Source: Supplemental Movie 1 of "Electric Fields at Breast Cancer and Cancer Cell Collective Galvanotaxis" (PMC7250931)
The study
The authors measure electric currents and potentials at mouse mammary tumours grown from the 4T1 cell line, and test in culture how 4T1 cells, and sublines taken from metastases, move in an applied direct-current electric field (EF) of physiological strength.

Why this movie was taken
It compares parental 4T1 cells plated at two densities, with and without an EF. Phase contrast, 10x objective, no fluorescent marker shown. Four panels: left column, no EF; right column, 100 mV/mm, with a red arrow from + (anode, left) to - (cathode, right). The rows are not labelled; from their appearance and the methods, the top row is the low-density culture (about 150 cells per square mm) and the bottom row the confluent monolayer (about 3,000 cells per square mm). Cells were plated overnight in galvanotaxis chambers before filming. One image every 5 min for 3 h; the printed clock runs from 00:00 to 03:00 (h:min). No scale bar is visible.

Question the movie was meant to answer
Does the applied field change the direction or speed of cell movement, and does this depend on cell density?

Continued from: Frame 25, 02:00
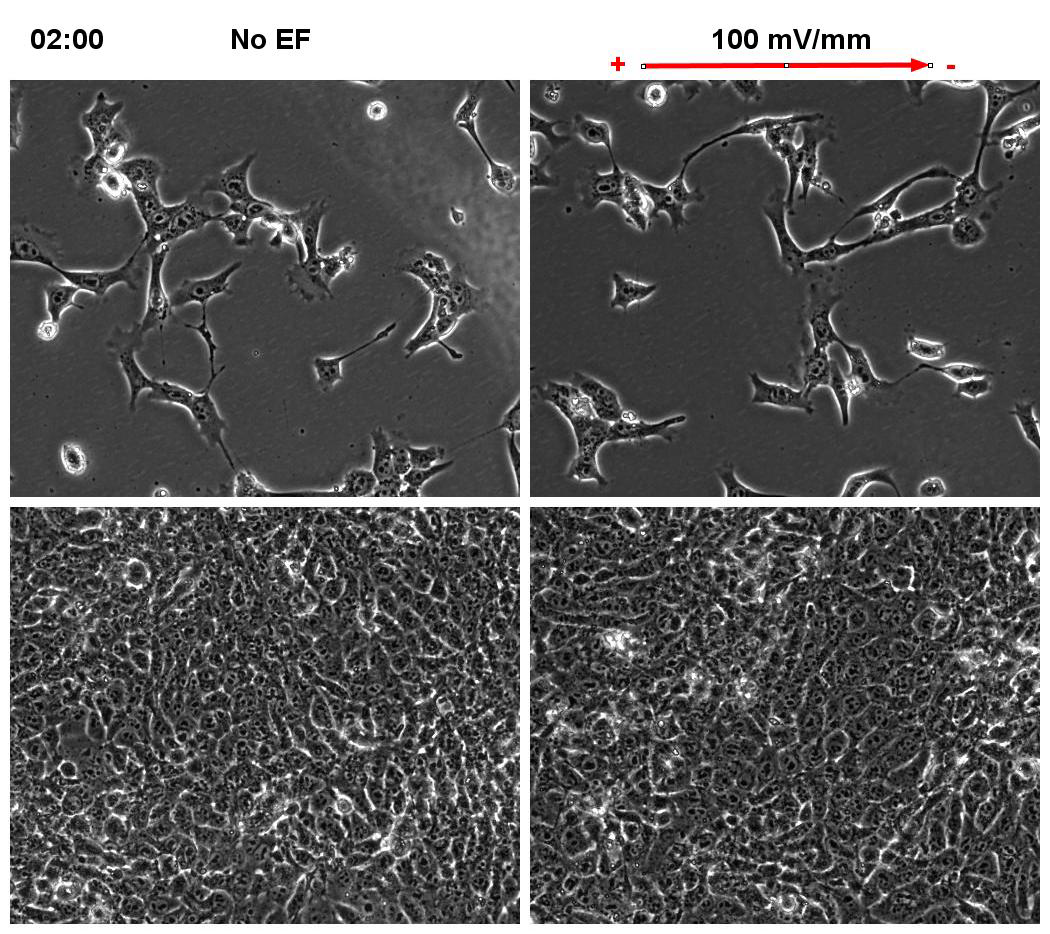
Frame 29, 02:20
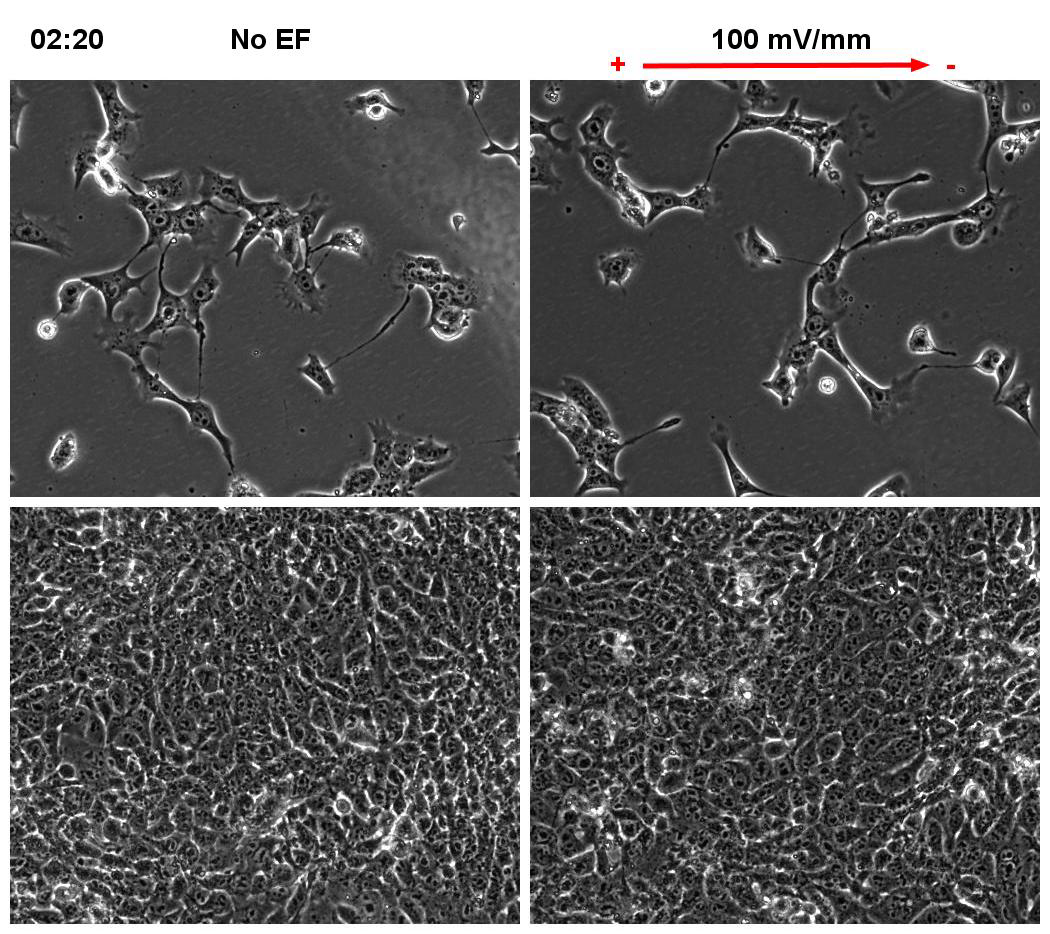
Sparse 4T1 cells keep trading contacts, and the field-exposed ones still share no heading. The free anode-side cell now counts against cathodal steering: it sends its point briefly further cathodally, then withdraws it and shifts slightly anodally by 02:20. The central chain's end cell pulls out of the chain, leaving a thin thread, loses its upper tether by 02:15 and contracts on its anodal side. The lower group's front then takes its place, rejoining the chain end.

Some protrusions do face the cathode: the upper cluster spreads a lamella there, and a lower-group cell elongates diagonally along an existing tether. Conversely, the central loop opens at its cathodal end by 02:10, leaving a knob-tipped process.

The bleb-bearing cell rounds up and separates from the lower group, favouring detachment or death.

In the control, a tailed cell links to the cathode-side group by 02:15. One daughter of that group's earlier division retracts its projection and tucks in against its sister, which looks like contraction rather than a new mitosis.

The field monolayer has travelled about one cell width anodally and still moves at just under half a cell width per hour. The control sheet shows no matching drift.

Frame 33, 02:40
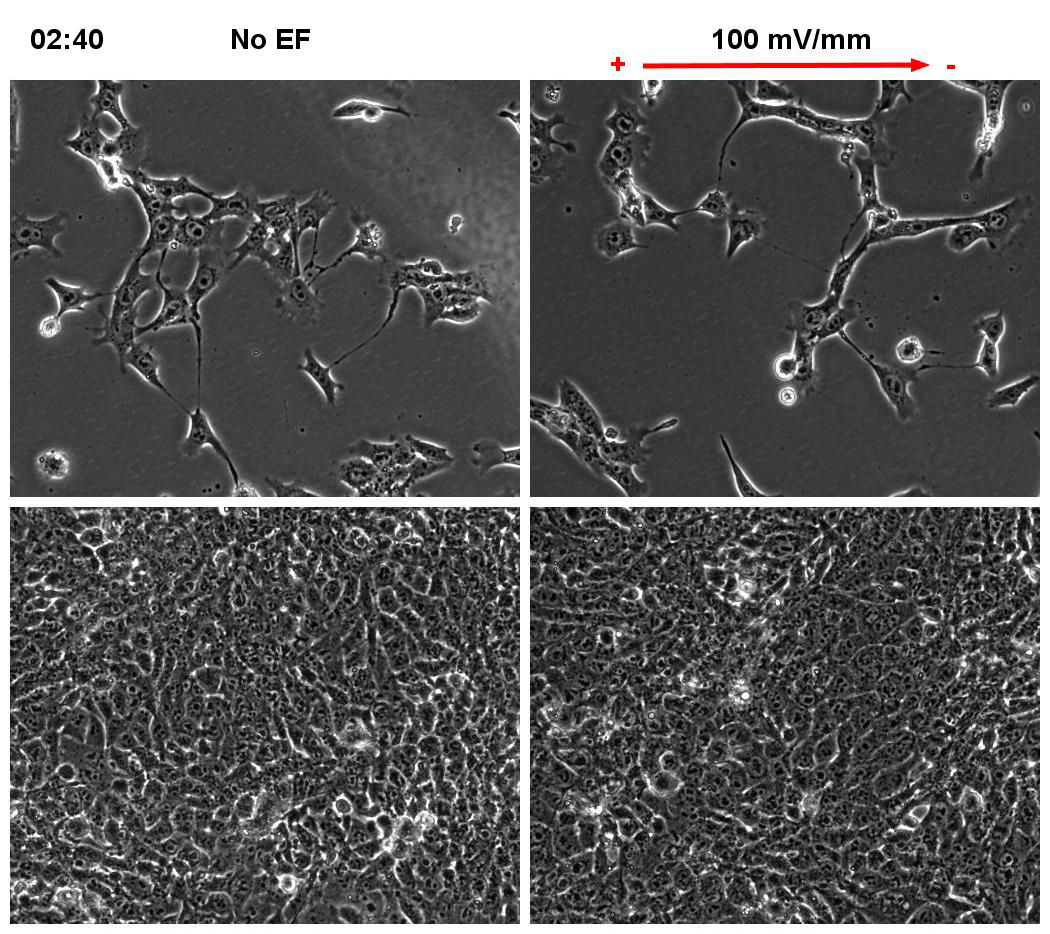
Repolarising sparse 4T1 cells still follow contacts more than the field. In the field, the cell with the cathode-pointing, knob-tipped process pulls it in by 02:30, then elongates across the field axis and meets the upper chain by 02:40, so a cathode-facing protrusion did not commit it to cathodal travel. The cell that left the central chain crawls anodally, trailing its thread, to the upper cluster's end cell. The free anode-side cell also nears that cluster, moving mainly across the field.

A counterexample is the elongated lower-group cell, which carries its body cathodally as its rear thins to a thread. It moves between two tethers, so traction could explain this. Another tether, on the cathode side, breaks by 02:35.

A lower-group cell rounds by 02:25–02:30 and stays round, probably entering mitosis. In the control, a cell becomes a spindle along the equivalent axis without a field, and the tucked-in daughter in the cathode-side group flattens again.

The field monolayer goes on drifting anodally, now a little over one cell width from its start, with its cells still beside the same neighbours. The control sheet barely changes position along this axis, so the movement persists only where packed cells meet the field.

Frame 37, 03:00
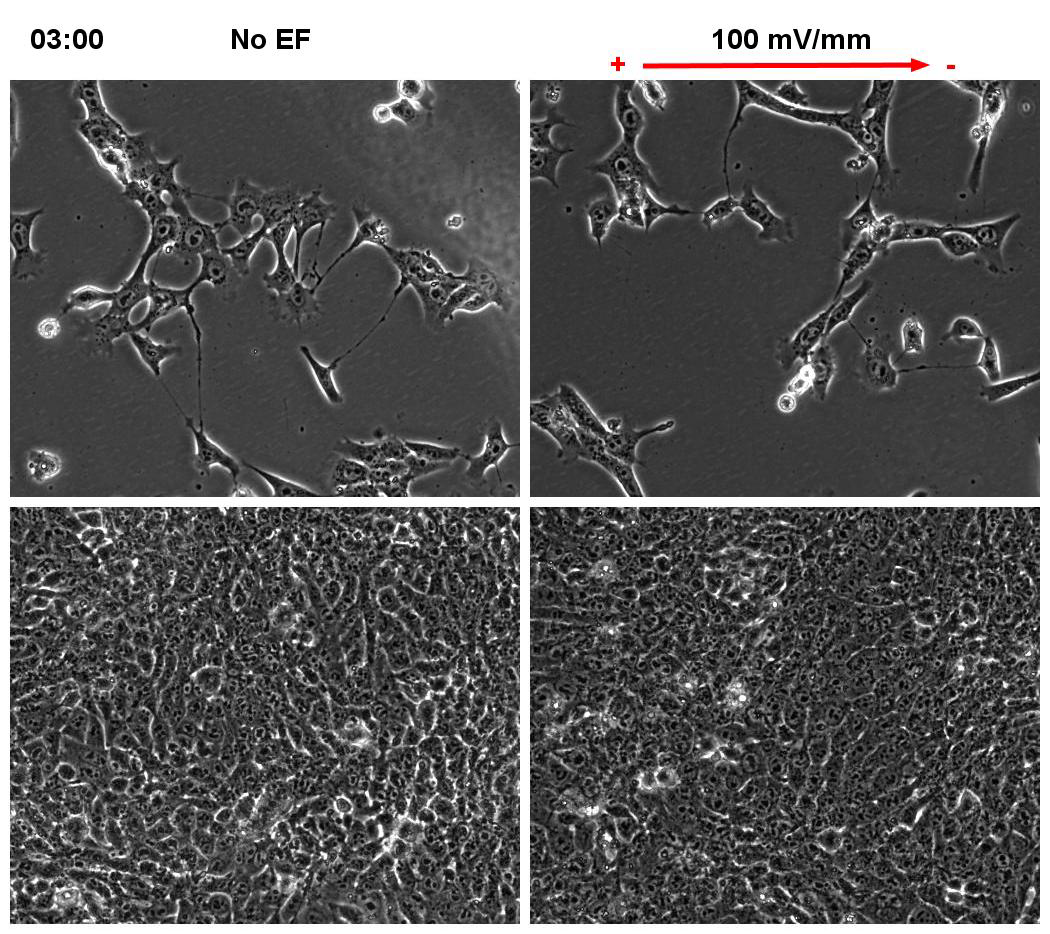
Sparse 4T1 cells end the movie motile but unsteered. In the field, the cell that had crawled anodally to the upper cluster's end cell reverses, fanning a lamella toward the cathode, yet the nearby free cell shifts anodally. The elongated lower-group cell shortens and gives back some of its cathodal gain, while the cell that had met the upper chain pulls away by 02:50, leaving a thread. Contact and traction probably still set these headings. The lower group's rounded cell becomes two touching bodies by 02:45, strongly supporting mitosis.

The control network also keeps remodelling, and its upper solitary cell shortens against the rounded body it carries, shifting in what would be the cathodal direction.

The field monolayer has migrated collectively toward the anode. Every region has moved that way, typically by a little over one cell width in three hours and by about two where it is fastest, while neighbours stay together and the control sheet shows almost no net shift along this axis. Regions differ too much for simple stage drift. Adhesion may let packed cells pool a weak cue, or density may change how each cell reads it; this movie cannot separate the two. A rounded cell in this sheet becomes paired bodies at 03:00, probably a division.

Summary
4T1 cells crawl by cycles of protrusion, adhesion and rear contraction, which adhesions and taut tethers couple to their neighbours. Sparse cells in both dishes were active throughout. They had spread, joined, pulled apart and retracted tethers by 01:00, and kept trading contacts until 03:00. In the field, one solitary cell stepped cathodally by 01:15, then turned across the field axis by 01:30. Other cells reversed, or moved anodally or along tethers, so no common heading emerged. Cells also divided in both dishes: control cells by 01:00, 01:10–01:15 and 01:35, and field cells probably by 01:30 and more clearly by 02:45.

The confluent cells behaved differently. The field-exposed sheet began creeping toward the anode after the first 10 minutes, reached a steady pace of nearly half a cell width per hour by about 00:40, and kept it until 03:00. Every region moved anodally, typically a little over one cell width in all, with neighbours staying together. The control sheet showed almost no net shift along that axis.

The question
For direction, the movie gives a clear answer in these fields of view: 100 mV/mm steers the monolayer to the anode but does not measurably steer sparse cells, whose average motion along the field axis is indistinguishable from zero, as in the control. The sheet's total shift varies from under one to about two cell widths between regions, which simple stage drift would not produce. The sparse dishes' substrate also stayed still along this axis, though that does not monitor the sheet's own position. Human keratinocyte sheets likewise move collectively to the anode at 100 mV/mm (PMC7753989). For speed, sheet cells move two to three times faster with the field, mostly because of this shared drift. Sparse cells in the field look about a quarter more mobile, but one field of view per condition cannot show that the field caused it.

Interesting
1. Density may switch on steering. I am confident that the sheet moves anodally and the sparse cells do not, less so of the reason. Confluent 4T1 cells hold about twice as much E-cadherin as sparse ones (PMC5862898), so adhesion could help cells pool a weak cue. Yet in mouse skin sheets strong adhesion resisted electrical control (PMC8307614). Knocking down E-cadherin in confluent sheets, and reversing the field, would test this.

2. Tethers may hold sparse cells back. Several cells travel along or between them, and released threads recoil, so I am fairly sure of the tension. In earlier work 4T1 tethers restricted cells from leaving their cluster, and E-cadherin knockdown blocked tether formation and sped migration (PMC5862898). Cutting tethers with a laser in the field would show whether freed cells then steer; the one cell released here did not.

3. A cathode-facing process may be a tail. In the sparse field culture, the anode-side group keeps a knob-tipped process toward the cathode from start to end while its bodies shift anodally and sideways. I am moderately sure of the movement, but unsure that the field causes it. Imaging F-actin and phosphorylated myosin light chain, then reversing polarity, would distinguish front from rear.

